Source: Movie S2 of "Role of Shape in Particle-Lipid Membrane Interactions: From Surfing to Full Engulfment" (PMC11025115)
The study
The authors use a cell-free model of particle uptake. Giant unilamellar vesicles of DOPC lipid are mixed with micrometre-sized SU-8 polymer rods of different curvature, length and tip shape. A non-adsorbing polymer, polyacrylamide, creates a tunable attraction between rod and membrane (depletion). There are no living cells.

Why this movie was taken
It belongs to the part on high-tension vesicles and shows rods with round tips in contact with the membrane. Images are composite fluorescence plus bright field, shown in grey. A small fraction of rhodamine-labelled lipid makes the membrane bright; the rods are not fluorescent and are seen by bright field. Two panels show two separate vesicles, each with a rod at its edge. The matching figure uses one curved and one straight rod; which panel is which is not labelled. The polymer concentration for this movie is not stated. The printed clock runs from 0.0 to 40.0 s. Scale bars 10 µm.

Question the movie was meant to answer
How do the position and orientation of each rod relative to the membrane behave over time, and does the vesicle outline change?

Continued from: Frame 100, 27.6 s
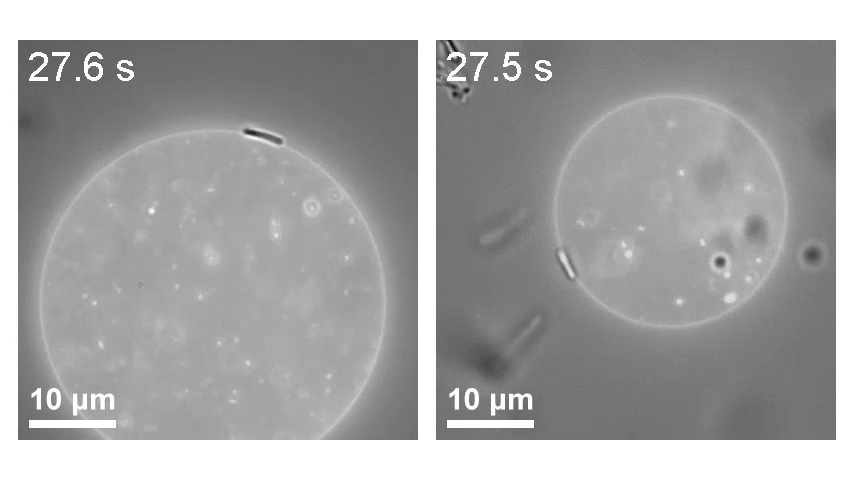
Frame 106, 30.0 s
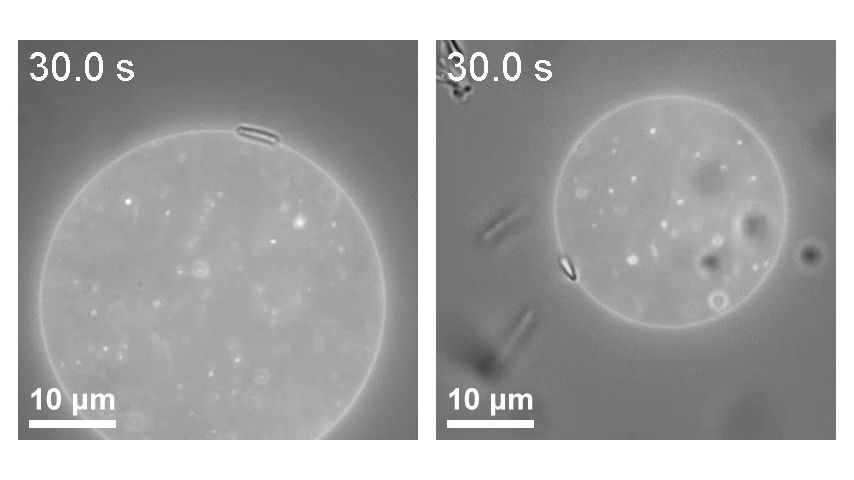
Both rods keep their side-on contact with the bilayer, so the fall seen at 27.6 s was more than a brief thermal dip, and longer contact probably makes return to the tip costly. They still move within the membrane's tangent plane. The curved rod stays flush with the contour until 29.6 s, then slides about 0.8 µm along it by 30.0 s. It still looks nearly straight, probably because its bend now lies in the tangent plane, letting its whole length touch the membrane.

On the smaller vesicle, the rod's profile shortens from about 4 to 2.7 µm by 28.8 s while its axis stays along the contour, then partly lengthens. One end remains nearly fixed and sharp as the other blurs, so the rod has probably swivelled some 45° over the vesicle surface, out of focus, and partly back; lift-off of that end is less likely. Sliding and swivelling fit non-specific adhesion to fluid DOPC. Both contours stay round, with no resolvable further engulfment.

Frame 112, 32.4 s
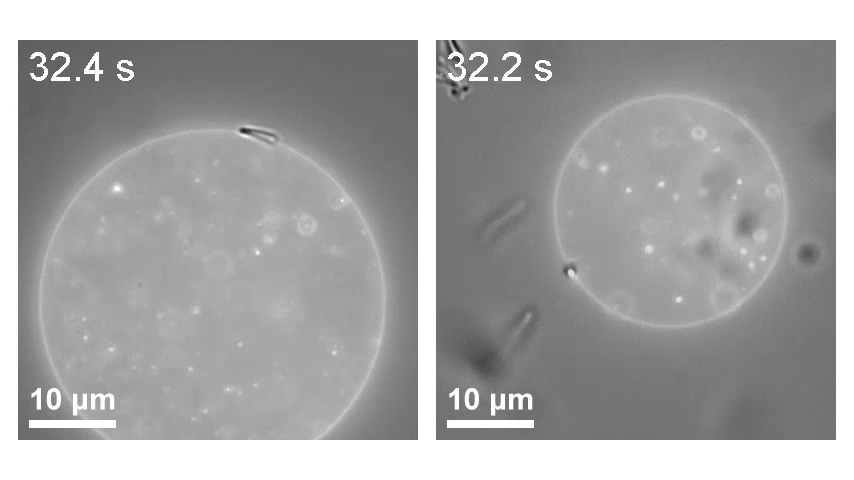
Both rods stay side-on to the bilayer and keep turning within its tangent plane, so this contact seems to restrain lift-off far more than swivelling. On the smaller vesicle, the rod's profile shrinks from about 2.7 µm to a compact spot by 31.5 s, fastest between 30.8 and 31.0 s, and remains compact at 32.2 s. Because the spot stays on the contour, the shaft probably now runs along the viewing axis, still tangent to the membrane. This supports the swivel reading at 30.0 s and makes lift-off of one end less likely. Thermal rotation suffices if depletion attraction fixes contact but no particular heading on a nearly spherical, fluid surface.

The curved rod moves little along the bilayer, but one end sharpens while the other splays from 30.8 s; with its projected length almost unchanged, it has probably swivelled only slightly out of focus.

The cross-section view shows how the smaller vesicle's rod sits. Its centre lies under 0.2 µm outside the contour and its dark rim reaches into the lumen, whereas a rod merely touching from outside would be centred about one radius out. The bilayer therefore probably curves slightly around its side, a shallow partial wrap, although the fringe leaves the depth uncertain. Both outlines stay round, consistent with tension blocking anything deeper.

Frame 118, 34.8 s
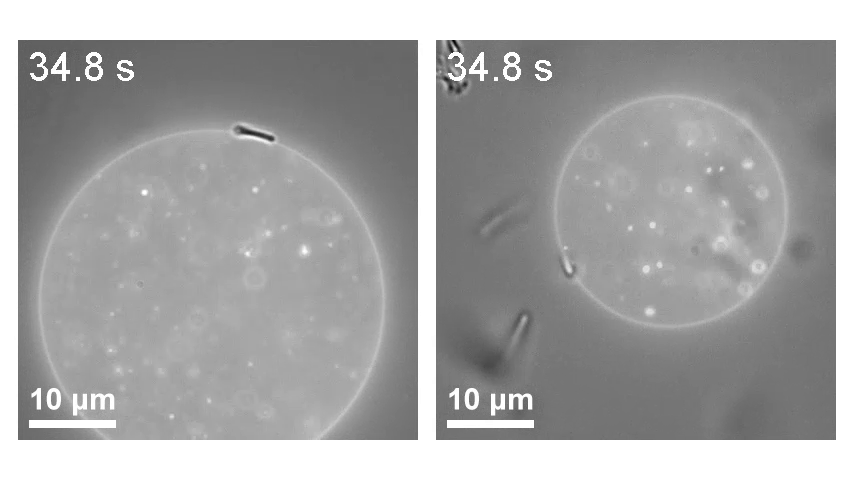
Both rods keep their side-on contact while turning within the membrane's tangent plane, so the adhered state still allows rotation but has shown no resolvable lift-off since 27.6 s. On the smaller vesicle, the compact profile lengthens to roughly 2 µm by 32.8 s, changes little until 34.2 s, then reaches about 3 µm by 34.8 s, always along the contour. The rod has probably swivelled back from the viewing axis toward the image plane. This return strengthens the swivel reading and argues against the end-on heading being a trap, as expected for thermal rotation on a nearly isotropic, fluid surface. A bright patch sits beside its lower end while the profile is short and is gone at 34.8 s. The steeply tilted rod probably bends transmitted light like a lens, so the patch need not be gathered lipid.

The curved rod slides about half a micrometre along the bilayer. The end that was splayed sharpens while the other becomes blunt, with little change in length, so the rod probably rocked slightly through focus.

Neither rod moves visibly inward and both outlines stay round. Longer contact has therefore not led to resolvable engulfment over about 7 s, consistent with tension outweighing the adhesion gained by deeper wrapping.

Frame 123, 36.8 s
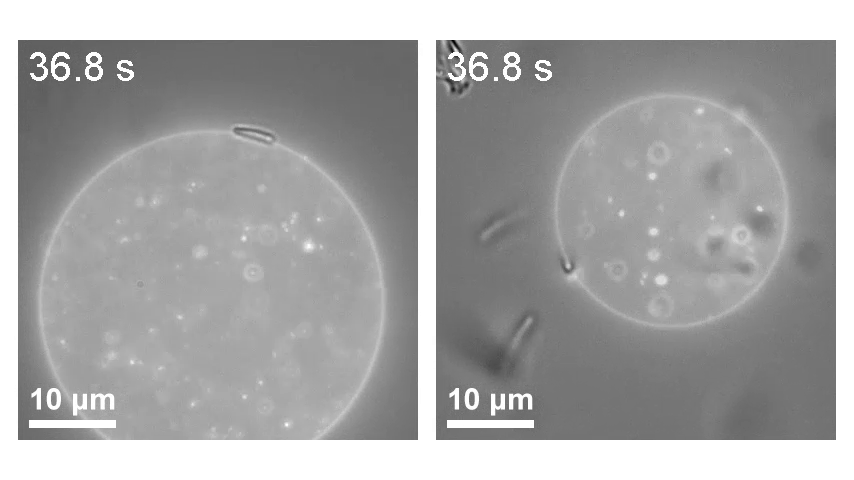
Both rods keep their side-on contact with the bilayer while thermal motion shifts them over its surface, and neither goes deeper. On the larger vesicle, the curved rod slides about half a micrometre along the contour by 35.6 s and returns by 36.8 s. Its unequal ends become alike by 36.0 s, then the whole shaft changes from dark to pale-centred with a dark outline. Because the nearby membrane stays sharp, the rod probably first levelled into the image plane, then moved bodily slightly above or below focus; rolling may contribute.

The other rod keeps a profile of about 3 µm until 36.2 s, then shortens to roughly 2 µm by 36.8 s, probably swivelling again toward the viewing axis. The bright patch beside its lower end returns as it shortens, just as it accompanied the short profile between 32.8 and 34.2 s. That pairing with heading points to light refracted by the steeply tilted rod; a vesicle drifting past or a lipid sleeve would not come and go with the swivel.

Both outlines stay round, so this mobility still brings no resolvable engulfment, consistent with high tension.

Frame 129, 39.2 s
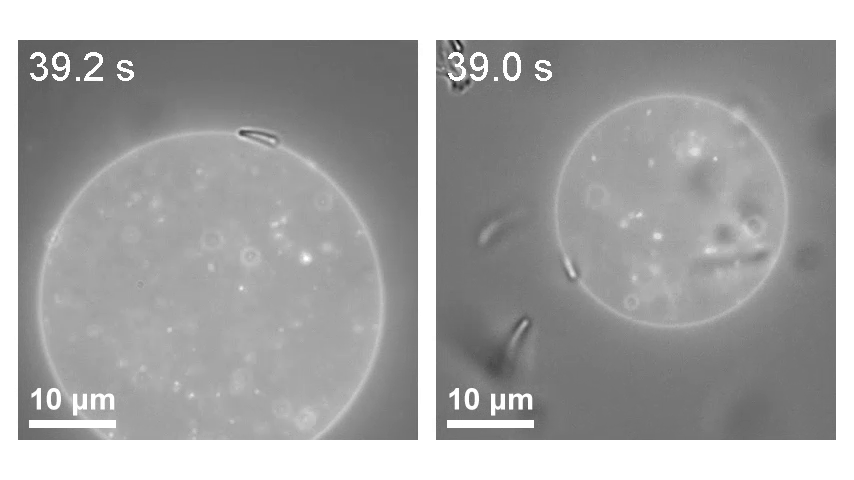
Both rods keep their side-on contact while still turning over the bilayer, and neither goes deeper. On the smaller vesicle, the rod's profile stays compact, at about 2 µm or less, until 38.2 s, then lengthens to roughly 3 µm along the contour by 38.8 s and remains so at 39.0 s. It has probably swivelled back from the viewing axis, repeating the earlier reversible turning and again showing no preferred heading.

The bright patch beside its lower end lasts while the profile is compact and is gone once it lengthens. That second cycle supports refraction by the nearly end-on rod, while a wrapping sleeve should have stayed with the rod.

The curved rod slides about half a micrometre along the larger vesicle, and one end narrows while the other splays, probably a slight tilt through focus. Both outlines stay round. Nearly 12 s of side-on adhesion has thus brought no resolvable engulfment beyond a possible shallow side wrap, consistent with tension outweighing the adhesion gain.

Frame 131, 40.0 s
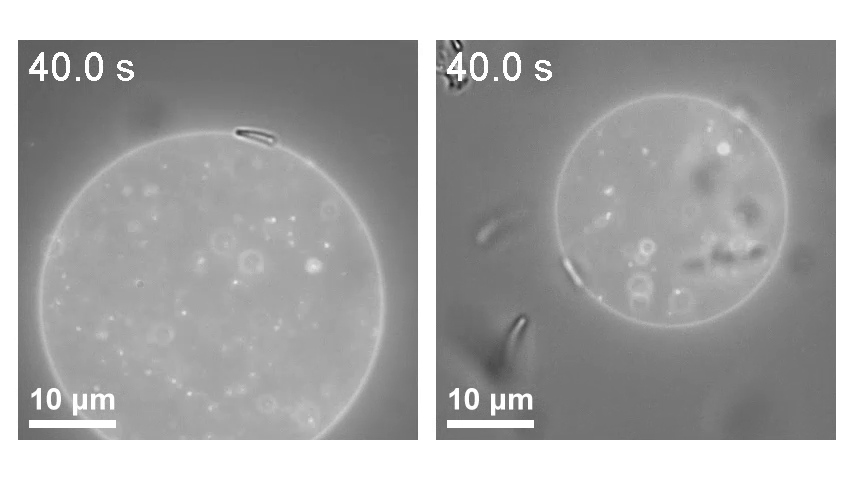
Both rods end the recording lying side-on against a round, undented vesicle, still mobile and little or no deeper. The smaller vesicle's rod lengthens in profile from about 3 to 3.5 µm by 39.5 s and holds there along the contour, so it has probably swivelled further into the image plane. Its axis lies about 0.1 µm outside the contour, compared with nearly 0.2 µm just after it fell; that change is too small to tell slow sinking from a shift in focus. The curved rod slips only about 0.4 µm along the bilayer.

The movie thus shows a mobile tip hinge, one fall onto the flank, then over 12 s of sliding and turning without return to the tip. Lying down probably gains depletion overlap at little membrane cost, whereas engulfment would draw in area against tension. A shallow side wrap is likely, because the smaller vesicle's rod straddles the contour; slower uptake after 40 s remains possible. The panels are separate recordings, so the near-simultaneous falls at about 27.5 s may reflect alignment by the authors or chance, and the earlier tip-bound period should not be read as a typical waiting time.

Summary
In this cell-free system, depletion attraction presses a rigid rod against a fluid DOPC bilayer, while membrane tension and bending resist wrapping. From 0 to about 27 s, both rods were held by one rounded tip and rocked about a mobile contact. Tilts were mostly below 30° until about 22 s, with two leans of the curved rod to just over 40° (9.6 and 10.4 s). The tip slid along the bilayer by up to about 1.5 µm, mostly against the lean, which fits thermal rotation about a point on the shaft. Larger leans began near 22 s, and both rods lay along the membrane by about 27.5 s. They then slid and swivelled without returning to the tip until 40 s. The movie's own title card calls these states tip-wrapped and side-wrapped and the change spontaneous. Side-on contact probably gains depletion overlap at little membrane cost, whereas engulfment would draw area against tension. The panels are separate vesicles, so the matching fall times may reflect alignment or chance.

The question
Each rod changed from a fluctuating end-on contact (0.0, 10.0, 19.6 s) to side-on contact (27.6, 30.0, 40.0 s). Its position stayed at the membrane throughout, with sliding along the surface and, on the smaller vesicle, at most about 0.1 µm of inward movement after the fall. Both vesicle outlines remained round: the smaller vesicle's radius was constant to about 0.1%, and no dent or sleeve was visible.

The movie answers position, in-plane orientation and gross outline clearly. It answers wrapping only partly. The smaller vesicle's side-on rod is centred under 0.2 µm outside the contour, closer than its apparent half-width, which suggests a shallow side wrap; the authors' side-wrapped example in Movie S1 sits similarly. Fringes around the rods leave the depth uncertain, out-of-plane tilt is inferred, and 40 s may miss slower uptake. With no low-tension vesicle and no flat-tipped rod here, it cannot show that tension, tip shape or curvature causes the behaviour. In the authors' Movie S3, a magnetic rod kept each orientation for tens of seconds with no field marked and changed when a field was applied. The authors describe such rods as flat-tipped, so a rounded tip may lower the barrier to falling. In other work, higher tension prevented wrapping of particles by vesicles (PMC10214445).

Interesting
First, both rods recovered repeatedly from tilt for over 20 s, although swings of nearly 30° took under a second. The smaller vesicle's rod stayed centred near the normal with a spread of about 10°, far narrower than its fast steps would give if it turned freely. Slight wrapping of the tip might supply a weak restoring torque; confidence is low to moderate. Tilt statistics from many rods, with tension set by micropipette and polymer concentration varied, could be compared with free rotation.

Second, the curved rod's bow nearly vanished as it became flush (27.2 to 27.6 s), after half-turn rolls near 12 s and 24 s. It probably rolled so that its bend lay in the tangent plane, letting its whole length touch without bending the bilayer. Confidence is moderate; fluorescent rods imaged rapidly in three dimensions would test this.

Third, the smaller vesicle's rod swivelled into near end-on view and back (28 to 39 s) without visible lift-off; a bright patch beside it came and went with the short profile, probably refracted light. Strong adhesion with low in-plane friction could explain the swivelling. Confidence is fairly high for swivelling, lower for friction; comparing its diffusion on fluid and gel-phase membranes would help.

